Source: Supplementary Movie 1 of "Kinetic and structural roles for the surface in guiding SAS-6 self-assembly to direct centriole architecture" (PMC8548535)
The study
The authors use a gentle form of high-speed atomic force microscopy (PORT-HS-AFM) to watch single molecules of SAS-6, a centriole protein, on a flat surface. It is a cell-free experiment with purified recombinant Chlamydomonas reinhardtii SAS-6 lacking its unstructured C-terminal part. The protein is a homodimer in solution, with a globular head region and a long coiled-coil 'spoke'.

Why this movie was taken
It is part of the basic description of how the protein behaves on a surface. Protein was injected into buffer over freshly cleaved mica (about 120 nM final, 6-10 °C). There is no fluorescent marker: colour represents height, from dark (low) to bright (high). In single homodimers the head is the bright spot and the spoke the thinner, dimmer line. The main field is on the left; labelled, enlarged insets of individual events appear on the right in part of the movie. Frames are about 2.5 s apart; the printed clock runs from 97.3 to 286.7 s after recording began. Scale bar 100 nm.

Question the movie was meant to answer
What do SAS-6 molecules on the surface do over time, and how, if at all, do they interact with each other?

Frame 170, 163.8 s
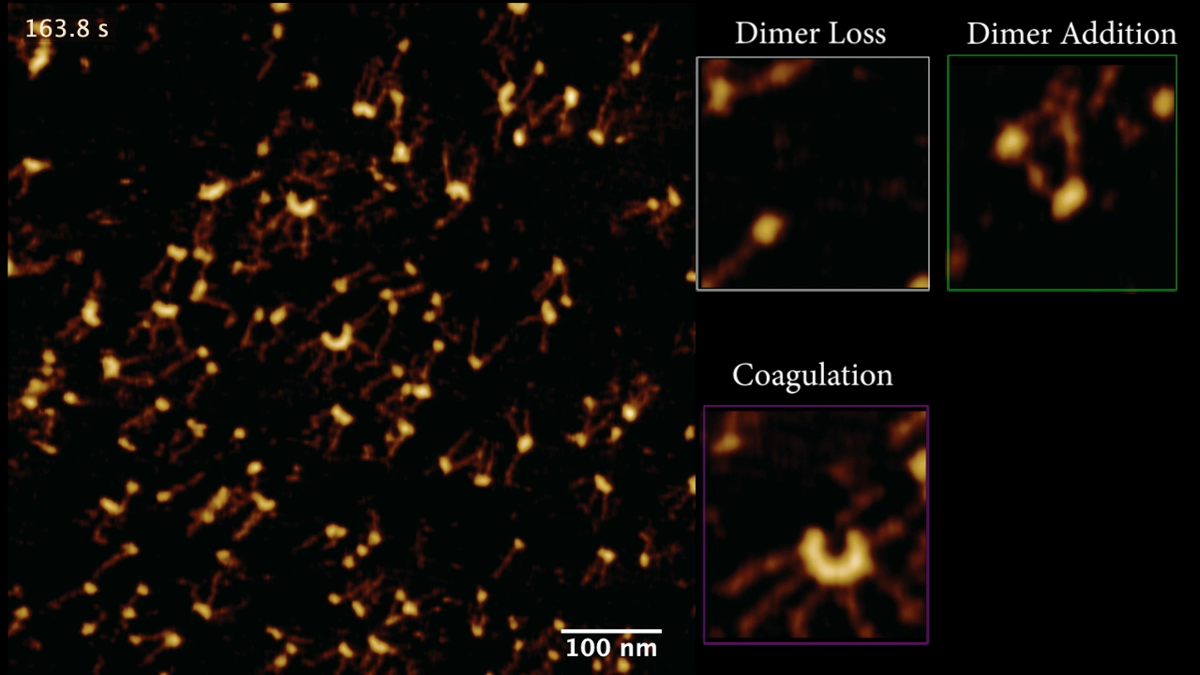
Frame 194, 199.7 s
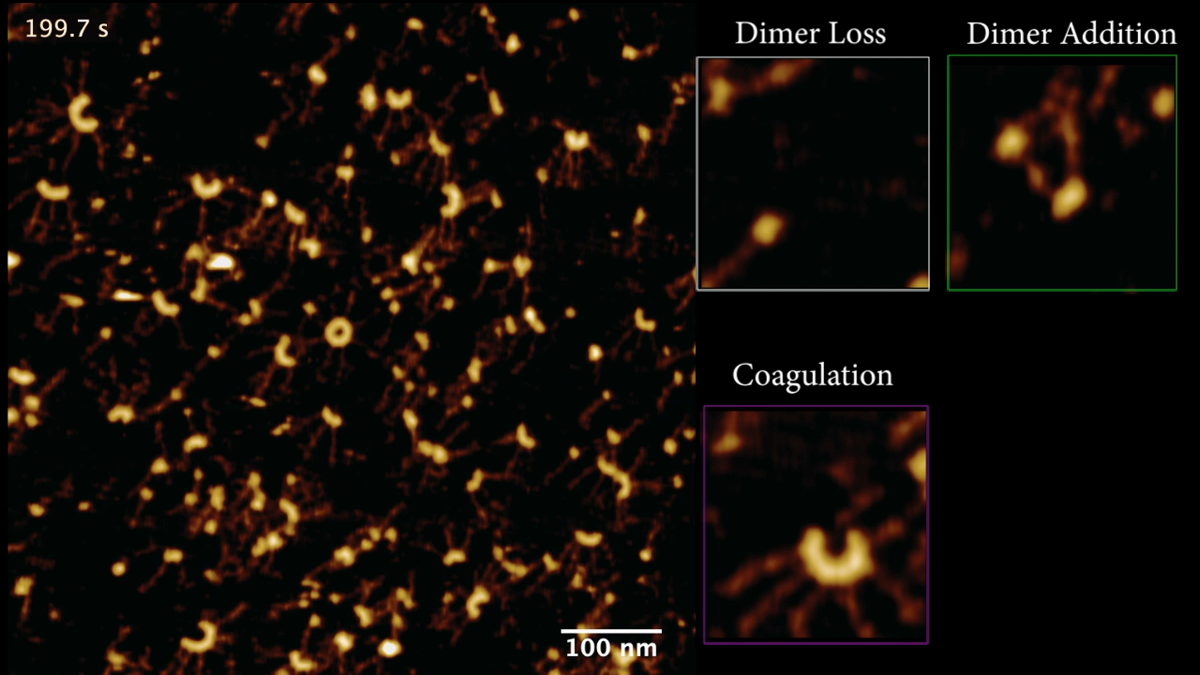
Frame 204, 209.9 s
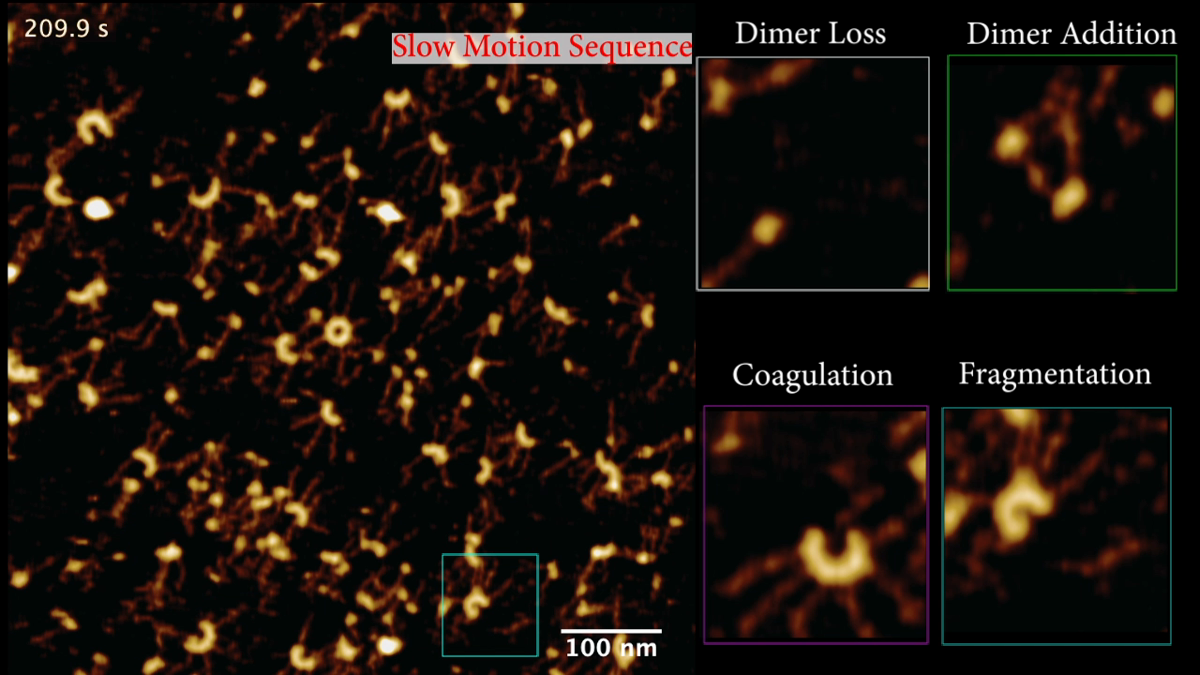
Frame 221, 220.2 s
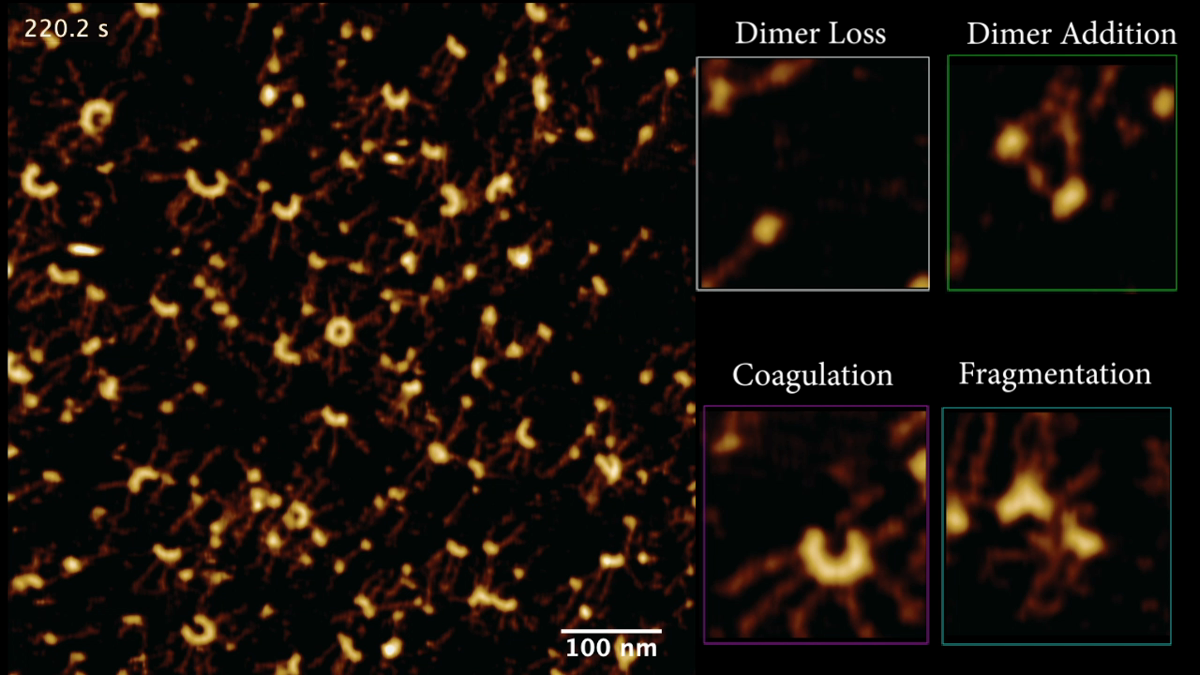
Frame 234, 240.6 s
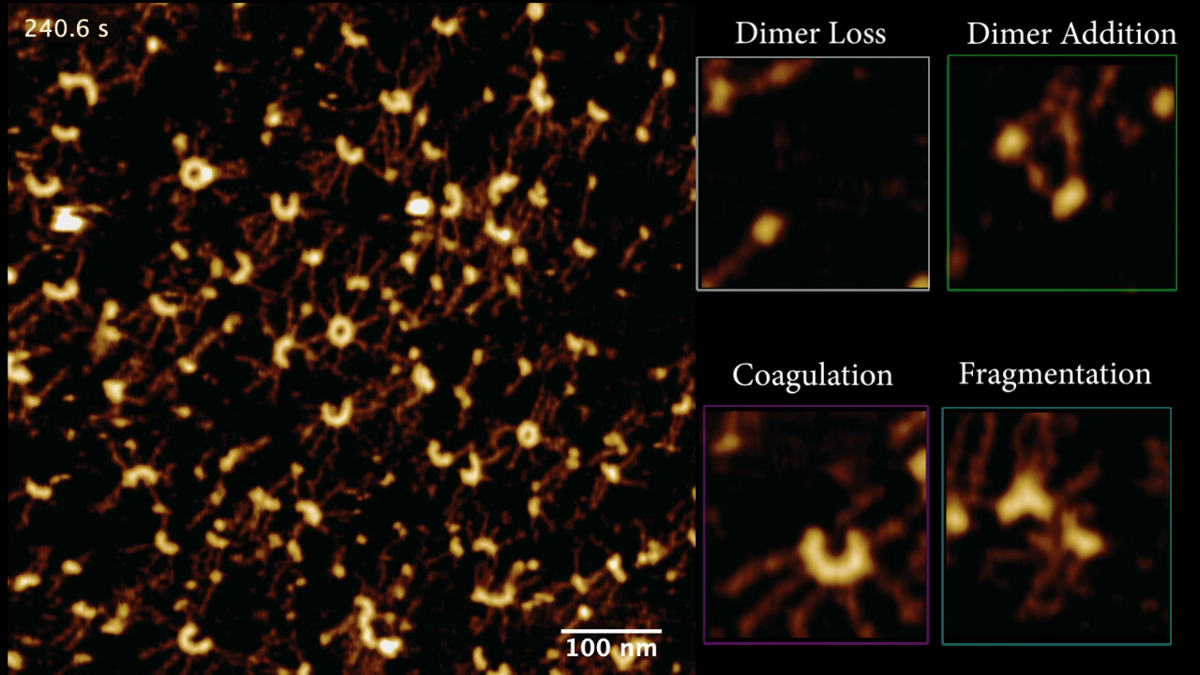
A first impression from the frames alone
A short open arc persists without closing for at least 120 s. Seen: in every sampled scan from 163.8 to 286.7 s a short crescent, probably 3-4 dimers, sits at almost the same spot with its convex side facing down. Its length fluctuates, but it neither grows into a C nor disappears. A similar arc stood within about 15 nm of this spot from 138 s. Meanwhile similar arcs nearby became rings. Its observed life matches or exceeds the original ring's closed life of about 107 s, which complicates my statement that closure explains persistence. Inference: gripping by mica, or balanced gain and loss at the ends, may make a short arc long-lived; alternatively, its dimers may be replaced one by one while the shape stays. A misfolded or blocked end dimer could stop growth.

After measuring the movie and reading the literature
One short SAS-6 arc stays two minutes unclosed
One short, open chain of the centriole protein SAS-6 stayed on the same spot for at least two minutes, with one end fixed while its other end gained and lost about one unit.

What is missing comes first: nothing in this movie tests why the arc persists, and the finding rests on one arc.

SAS-6 dimers on mica join head to head into arcs, and some arcs close into rings. The first reader noticed a short arc that neither closed nor vanished. The pixels support this. With repeated frames removed, the arc is in 49 of 49 scans from 163.8 s to the end at 286.7 s, on one spot, with negligible drift. Nearby arcs became rings meanwhile.

Unwrapped along its curve, one end is fixed to about 0.7 nm while the other steps out and back by about one dimer, so the arc has roughly three or four dimers. The spoke at the fixed end keeps its angle in 47 of 49 scans. The next is steady in 44 of 49 but shifts for five scans, under an overlapping neighbour; the third is clear in 32 of 49. So the same end dimer very probably stays; a constant three-dimer core is likely, not shown. This speaks against complete replacement, and refines balanced gain and loss: only one end is active. Anchoring to mica fits but is untested; a blocked end is possible.

The arc present at 138-148 s should not be added to the lifetime: it shortened, turned and moved before settling.

Is it exceptional? Weakly. The fixed end is found in 1 of 8 arcs measured, but persistence is not unique: other arcs stay 50-105 s. The paper applies one dissociation rate, 0.046 per second per bond, to all sizes. Two given bonds would both last 123 s with probability about 1e-5. Yet the arc was chosen afterwards, rebinding within a scan is hidden, and one long-lived bond among the roughly 27 present at the start would be only mildly surprising. The wider field agrees roughly with the published rate, and crowding raises apparent stability later. The comparison with the ring is between two single objects, both cut off by the movie's end.

The source shows reversibility, counts short oligomers and studies immobile spokes in rings; in the passages and Figs 1-5 it gives no lifetimes of single short arcs. I did not open Fig. 6 or supplementary figure pages. Stalled arcs fluctuating by one subunit are known for listeriolysin; FtsZ filaments on mica fluctuate at both ends. This is a real, modest observation. Spoke-resolved survival of every arc, in several recordings and at different ionic strength, would decide whether pinning matters.

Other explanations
1. Ordinary gain and loss at the published rate, with this arc as the lucky tail. For: one end does fluctuate, and the rough one-bond expectation above and the later two-head footprints (11-13 objects over 51 s, rings included) are compatible. Against: with equivalent ends, both should move; here one does not. Likelihood 0.25.
2. One-by-one replacement with shape kept. For: middle spoke shift at 179-189 s, third spoke often unclear. Against: end spoke angle constant in 47 of 49 scans. Complete turnover 0.07; turnover of one inner dimer cannot be excluded.
3. Different arcs on the same site after 163.8 s. Against: no empty scan and no centroid jump. 0.02.
4. Blocked or misfolded dimer at the fixed end. For: no gain there in 123 s. Against: does not explain bond survival; nothing in height marks that end. 0.1 as main cause, compatible with pinning.
5. Artefact (repeated frames, drift, tip imprint, chance overlap). Against: duplicates removed, drift negligible, neighbours change, shifted-field links 0-3%. Under 0.02.
6. Crowding that slows escape and favours rebinding. For: the stay-in-place fraction of 180-320 px2 objects rises from 0.57 to 0.74. Against: this arc was already fixed at 164 s, when few were. 0.15 as main cause, likely a contributor.

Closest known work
Nearest opened: PMC4841516 (passages; listeriolysin O, high-speed AFM). Same: arcs stall short of a ring and fluctuate by about one subunit over 60 s. Differs: about 20-mer arcs on lipid, rings never seen. What is left as new: for SAS-6, one arc with one fixed and one active end.
- PMC8548535 (opened; source). Same: reversible exchange, partial rings, immobile spokes in rings. Differs: no lifetimes of individual 3-6-mers in what I read, uniform koff.
- PMC7914567 (opened by passages; FtsZ on mica). Same: end kymographs with gain and loss. Differs: both ends fluctuate.
- PMC8217511 (opened by passages; SAS-6 monobodies). Same protein and surface; equilibrium images, no arc lifetimes in passages read.
- PMC4823331 (search opening only, not opened): pneumolysin arcs trapped by subunit depletion; here protein is still accumulating.
- The earlier SAS-6 AFM paper (source ref. 27) was not found in the search and not read.

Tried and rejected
- Mask area as dimer count: rejected late in the movie; contour length used.
- Is the arc unique? Persistence is not: several arcs last 50-105 s in place. Of 9 objects of 180-320 px2 at 163.8 s, 1 reached the end with strict linking, 3 with loose linking.
- Is one-ended exchange general? Not shown: 1 of 16 ends on 8 arcs has SD under 1 px; the other 15 have 1.99-9.48 px, over shorter and unequal windows.
- Is the field more stable than koff predicts? Not established. Median residence at 163.8 s is 5 s, close to my estimate for a 4-mer. Two-head footprints are compatible with koff. Three-head survival looked too frequent, but head counts from footprints are approximate.
- Continuous tracks for three spokes: narrowed to the end spoke after counting scans.
- The arc at 138-161 s is not counted in the lifetime: it moved about 15 px and turned.

